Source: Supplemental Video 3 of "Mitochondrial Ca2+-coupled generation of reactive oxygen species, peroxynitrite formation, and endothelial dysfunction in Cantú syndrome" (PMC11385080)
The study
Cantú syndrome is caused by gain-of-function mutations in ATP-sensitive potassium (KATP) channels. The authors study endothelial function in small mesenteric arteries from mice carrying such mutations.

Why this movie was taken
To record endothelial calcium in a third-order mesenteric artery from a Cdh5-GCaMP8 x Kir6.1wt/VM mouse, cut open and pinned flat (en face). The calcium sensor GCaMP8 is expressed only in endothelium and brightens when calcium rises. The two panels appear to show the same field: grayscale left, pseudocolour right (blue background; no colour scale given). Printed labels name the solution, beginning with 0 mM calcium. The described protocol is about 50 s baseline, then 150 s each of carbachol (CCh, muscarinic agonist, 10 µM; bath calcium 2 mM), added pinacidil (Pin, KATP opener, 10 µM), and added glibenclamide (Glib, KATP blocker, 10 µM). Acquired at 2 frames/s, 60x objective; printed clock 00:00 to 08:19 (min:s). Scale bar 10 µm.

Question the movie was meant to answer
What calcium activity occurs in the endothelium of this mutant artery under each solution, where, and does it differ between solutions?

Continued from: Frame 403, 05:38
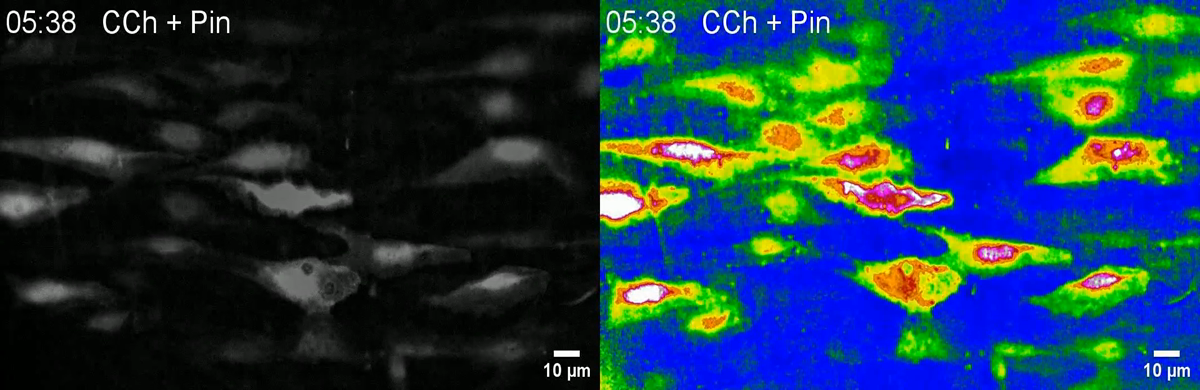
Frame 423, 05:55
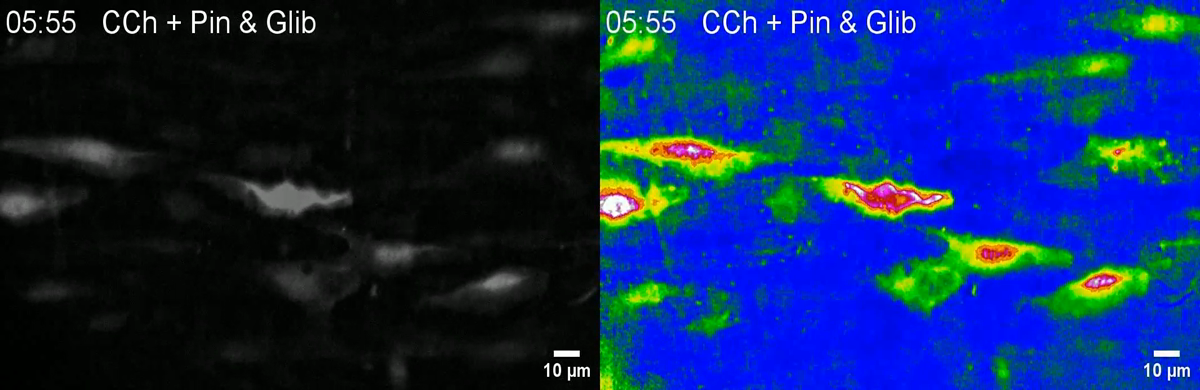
The shared calcium response is winding down, and a few endothelial cells sustain it. From 05:38 to 05:46 the already fading cells, including the tapered one, keep losing GCaMP8 signal, while the raised-centre, field-edge, compact, branched and central cells hold. By 05:55 most responders are near rest, but about six cells stay raised after nearly 30 s, well beyond the earlier transients. Continued IP3-driven release, store-operated entry or slow extrusion could sustain them.

Clearance began before glibenclamide was labelled, so if the label is right, KATP block did not start it. In skeletal muscle of mice with this mutation, channels are about tenfold less sensitive to glibenclamide or resistant to it [PMC7734337], so block here may be incomplete.

At 05:49, in the first view under the new label, most cells are dark while the central and compact cells stay bright; by the next view, under a second later, the earlier pattern is back. Calcium cannot clear from so many cells and return within two frames. This single view is probably out of sequence, as the quiet view at 05:24 may be, so the printed order, and with it the exact moment of drug addition, is uncertain.

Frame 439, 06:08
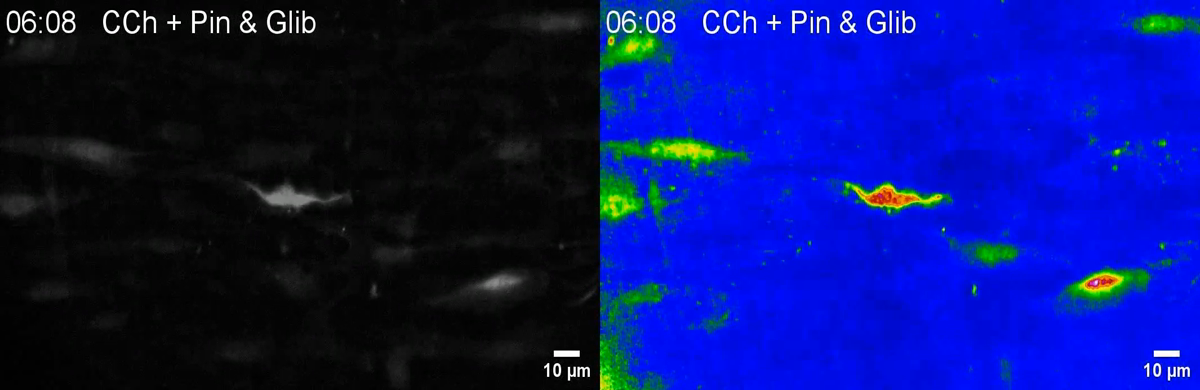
The remaining sustained calcium responses are now ending one cell at a time. The field-edge cell, the elongated cell with the raised centre beside it and the branched cell just beyond the central one hold until about 05:59, then lose GCaMP8 signal steadily through 06:06, leaving only weak glows around their probable nuclei. The central cell and the compact one farther along the vessel stay high, now more than 40 s after the shared rise was first seen, though the central cell's peak may be saturated. Pumps and ER reuptake have probably overtaken release and entry in the first group, while continued IP3-driven release or store-operated entry sustains the other two.

No new cell ignites. Depleted stores or refractory IP3 receptors after the shared response could explain this. Glibenclamide could also contribute by depolarizing the cells and weakening calcium entry, but the unequal timing and earlier onset of clearance do not single it out.

By 06:08 the central cell has narrowed to a bright core and the field closely repeats the odd single view at 05:49. That view therefore probably belongs to this end of the response and was displaced in the printed sequence, which makes the position of the drug label within this stretch doubtful.

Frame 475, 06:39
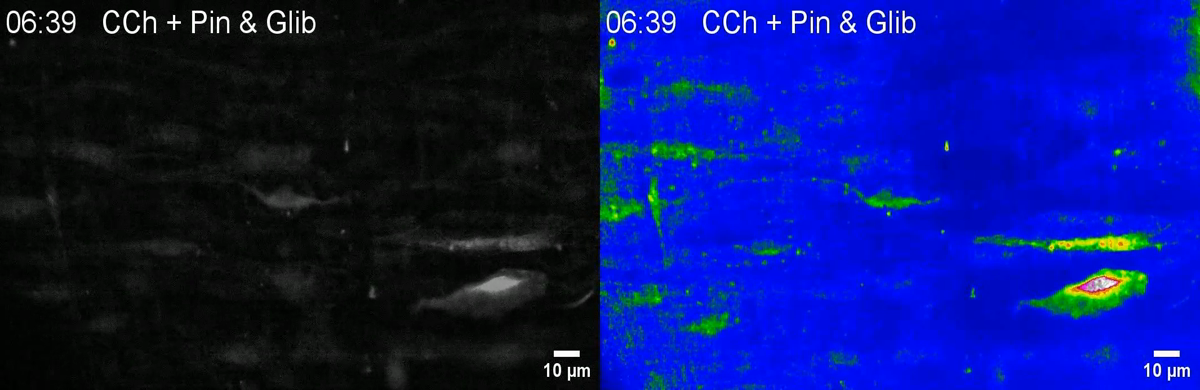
One endothelial cell mounts a strong calcium response in this stretch labelled glibenclamide. Between 06:08 and 06:10 the central and compact cells both lose most of their GCaMP8 signal in a single frame, while fine structure sharpens and image grain coarsens across the field. Clearance cannot be that fast and simultaneous, so this is a join or refocusing and the end of their sustained response was not seen.

The compact cell, near rest until about 06:21, then lights: signal appears at 06:23 in a patch around its probable nucleus, spans about 20 µm by 06:25, 35 µm by 06:29 and 50 µm by 06:35, and is still high at 06:39. This fits IP3-driven release starting in perinuclear ER and spreading at only about 2-3 µm/s, more than tenfold slower than in the tapered cell. A response of some 15 s without decline suggests continued release or entry rather than one brief transient.

Receptor-driven signalling is therefore not abolished here if the label is correct, which does not test whether this cell's KATP channels are blocked. Because of the join, how long the cell had to refill its stores is unknown.

The elongated neighbour has looked raised since 06:10 without fluctuating, so sustained calcium and a focus offset both remain possible. Other cells show no clear new transient.

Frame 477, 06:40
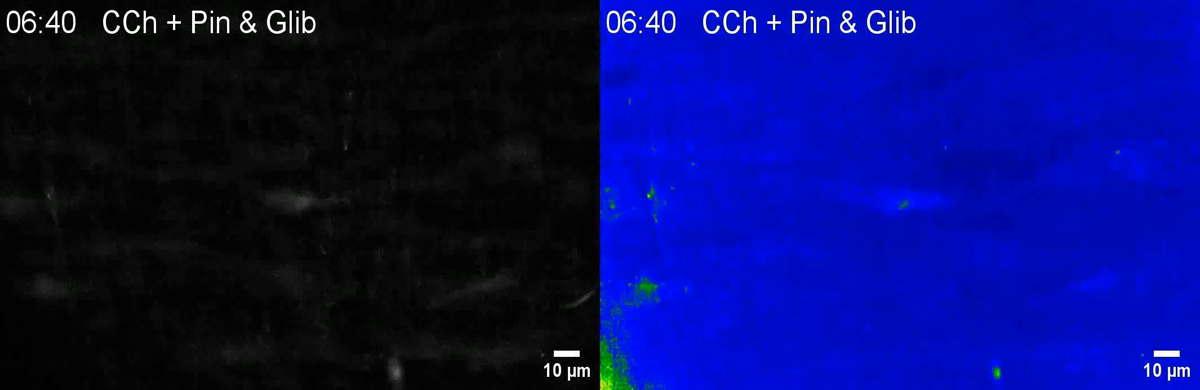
The endothelium's true calcium change cannot be read across this second. The strongly responding cell holds its bright perinuclear peak and its cytosolic signal unchanged through 06:39, then loses nearly all of its GCaMP8 signal by the next frame, about 0.8 s later, leaving a faint streak. Earlier transients took several seconds to fall, and weaker cells across the field drop at the same step. A join between recordings is therefore far likelier than synchronous clearance or a sudden glibenclamide effect.

The field that appears at 06:40 is not simply a dimmer version of 06:39. Its focus and resting structure match the lone quiet view at 05:24 and continue those seen just before 05:23 better than the blurred field at 05:25 did. Fine specks that had built up during the shared response are missing again. The printed order after 05:23 may therefore not be the order in which the cells were recorded, and quiet here need not mean recovery from the response before it.

The elongated neighbour appeared with the 06:10 step and vanishes with this one, so its steady glow was probably focus- or recording-dependent rather than sustained calcium. The remaining small patches show no clear new response.

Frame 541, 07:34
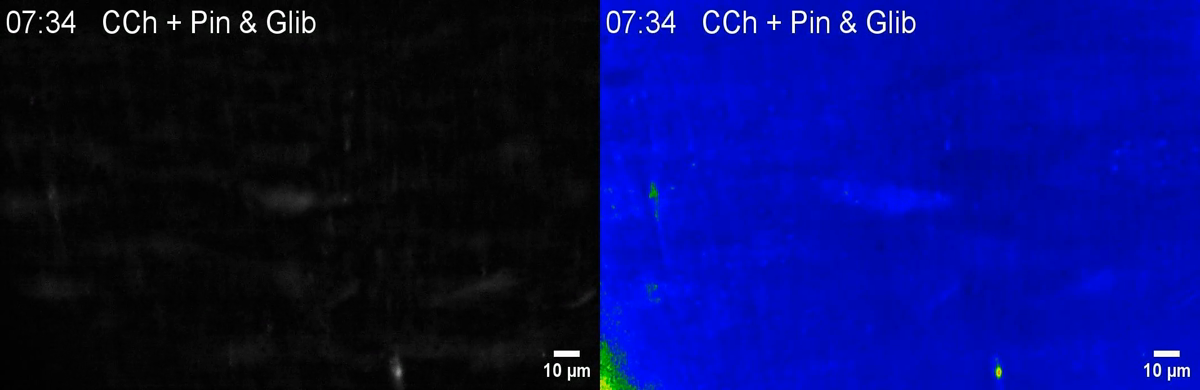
The endothelium is sparsely active in this glibenclamide-labelled stretch, but one cell fires fully. Between 07:10 and 07:16 the cell that filled almost end to end at 03:18 does so again: GCaMP8 signal rises within about a second around its probable nucleus, spreads along the tapered body, and falls to half in about 5 s. Height and duration resemble its earlier response, so IP3-driven release, ER content and pumping are all still working in this cell. Elsewhere no cell fills for the whole 54 s; a small patch near the field edge fades by 06:49 and the central cell's faint glow only flickers.

One whole-cell response in nearly a minute is well below the 6-9 per minute counted under carbachol and early pinacidil, so the fall in frequency is probably real, although the softer focus here may hide weak events.

KATP block could have depolarized the cells and reduced calcium entry, so fewer reach threshold; muscarinic desensitization fits as well. Because the recording order is doubtful across the 06:40 step, neither the previous state of these cells nor the drug timing is secure. Without a time-matched run lacking glibenclamide, the change cannot be assigned to the drug.

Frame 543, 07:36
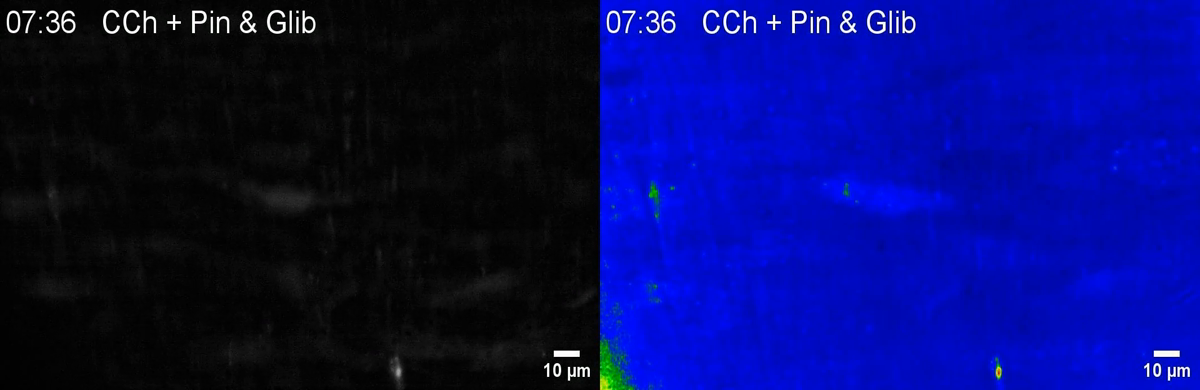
The endothelium stays almost silent under glibenclamide, with one faint candidate for local activity in the central cell. Between 07:34 and 07:35 a spot roughly 2 by 5 µm near one end of that cell crosses into a higher step of the map and holds to 07:36, while GCaMP8 signal in the cell end around it also rises slightly. A small cluster of IP3 receptors releasing ER calcium, or brief local entry, could do this without igniting a wave; the rest of the cell and its neighbours do not follow.

I would not count it as an event yet. The spot was already slightly raised at 07:34, and the vertical streak, the compact bright spot and the noisy corner also climb a little over the same interval, as a small focus or intensity shift would produce. Even if it is real, so weak a signal would show only that some local signalling persists, not whether KATP channels are blocked.

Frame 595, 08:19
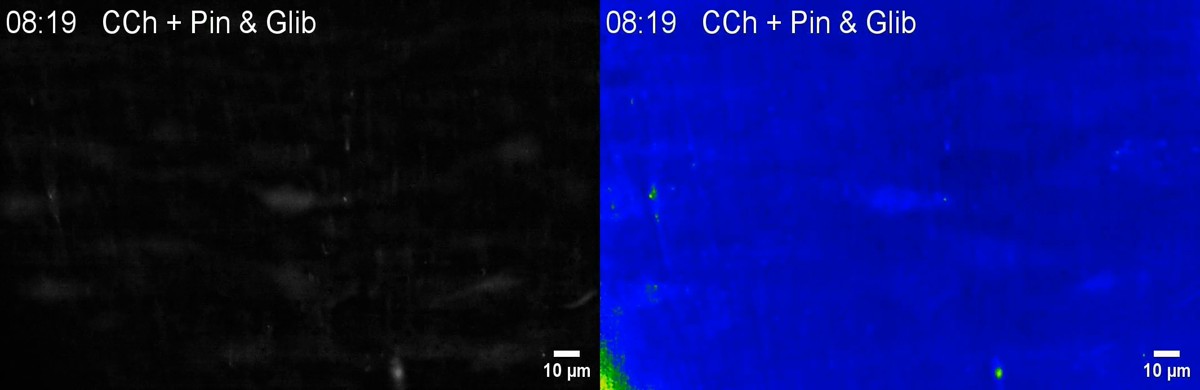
The endothelium can still ignite in this glibenclamide-labelled stretch: the central cell fires strongly and an adjoining cell rises with it. The 07:36 spot fades within about a second. At 07:42 the central cell first brightens near its centre; by 07:43 the near end and the adjoining cell rise in the same frame, and the far end follows by about 07:45. IP3-receptor release thus probably began near the centre and spread outward, which does not support the earlier spot as the initiation site. The adjoining cell peaks near 07:47 and falls first; the central cell's core stays high until about 07:51, perhaps saturated, leaving a probable nuclear glow that fades through 08:05. The field is near rest at 08:19.

The adjoining cell's separate peak, across a dimmer gap, argues against simple glare. Its start within about a second of the central cell fits IP3 or calcium passing through gap junctions, but a shared trigger could do the same. The small spindle-shaped cell rises weakly at 07:40 and again, around its probable nucleus, at 07:47-07:49.

Thus activity is sparse but not abolished here. With doubtful recording order, focus shifts and no time-matched control, this one artery shows carbachol-associated transients, single or shared between neighbours, but cannot assign the later changes to KATP opening or block.

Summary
Muscarinic receptors on endothelial cells generate IP3, which releases ER calcium; calcium entry helps refill the stores, and pumps clear the cytosol. In nominally calcium-free solution (00:00-00:49), GCaMP8 showed only a faint resting glow and no clear events. Under carbachol, the first cells answered from about 01:19, and a wave crossed one tapered cell at 01:28-01:31. Cells then fired repeatedly, each transient usually lasting 4-7 s at half height. Most were isolated, but at 03:19-03:28 five neighbouring cells lit in turn across about 65 µm, starting just before the pinacidil label; adjoining pairs followed at 04:16 and 05:03.

From 05:25 many cells were raised together, recruited by about 05:29. Decline began around 05:32, and a few cells stayed high for 30-40 s. Later stretches were sparse, with strong firing at 06:23, 07:10 and 07:42.

The printed order after 05:23 is doubtful. Single views at 05:24, 05:49 and the very last frame do not fit their neighbours: the first matches the stretch after 06:40, the second 06:08 and the last, most weakly, the stretch after 06:10. Abrupt joins at 05:25, 06:10 and 06:40 separate stretches with different focus, and the field at 06:40 continues 05:23 better than 05:25 does.

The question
Partly answered. The movie clearly shows carbachol-associated activity against a quiet baseline: transients in single cells, often strongest around the probable nucleus and sometimes shared with neighbours. Because calcium was restored with carbachol, their contributions cannot be separated. Whole-cell events ran at about 6 per minute under carbachol (about 8 late in that period) and 9 per minute under pinacidil to 05:23, not a clear difference in one artery. The widespread rise at 05:25 carries the pinacidil label, but it begins at a join. The stretch after 06:40, labelled glibenclamide, had about 2 events per minute. Since stretches may be out of order, these drug labels are not secure, and without time-matched or replicate recordings the differences cannot be assigned to KATP channels.

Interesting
1. Neighbours may recruit one another. The 03:19 sequence advanced near 10 µm/s, and the broad cell lit first on the side facing the branched cell that had just fired (04:16). Confidence: moderate for the 03:19 sequence, low for the pairs. Test: full-rate onset maps with and without gap-junction block, compared with shuffled event times.

2. Cells refire at short, irregular intervals. The cell with the raised centre flared seven times, 17-39 s apart (02:09-04:51); the small spindle-shaped cell refired after 11-55 s. Store refilling or IP3-receptor recovery could set the minimum. Confidence: moderate. Test: slow SERCA or block store-operated entry and measure intervals.

3. One cell can ignite at different sites. The tapered cell's tip glowed for about 9 s before its first wave (01:19-01:28), but its second response began around the nucleus (04:33). Confidence: moderate. Test: faster imaging with repeated stimulation, then IP3-receptor and laminal-hole staining.

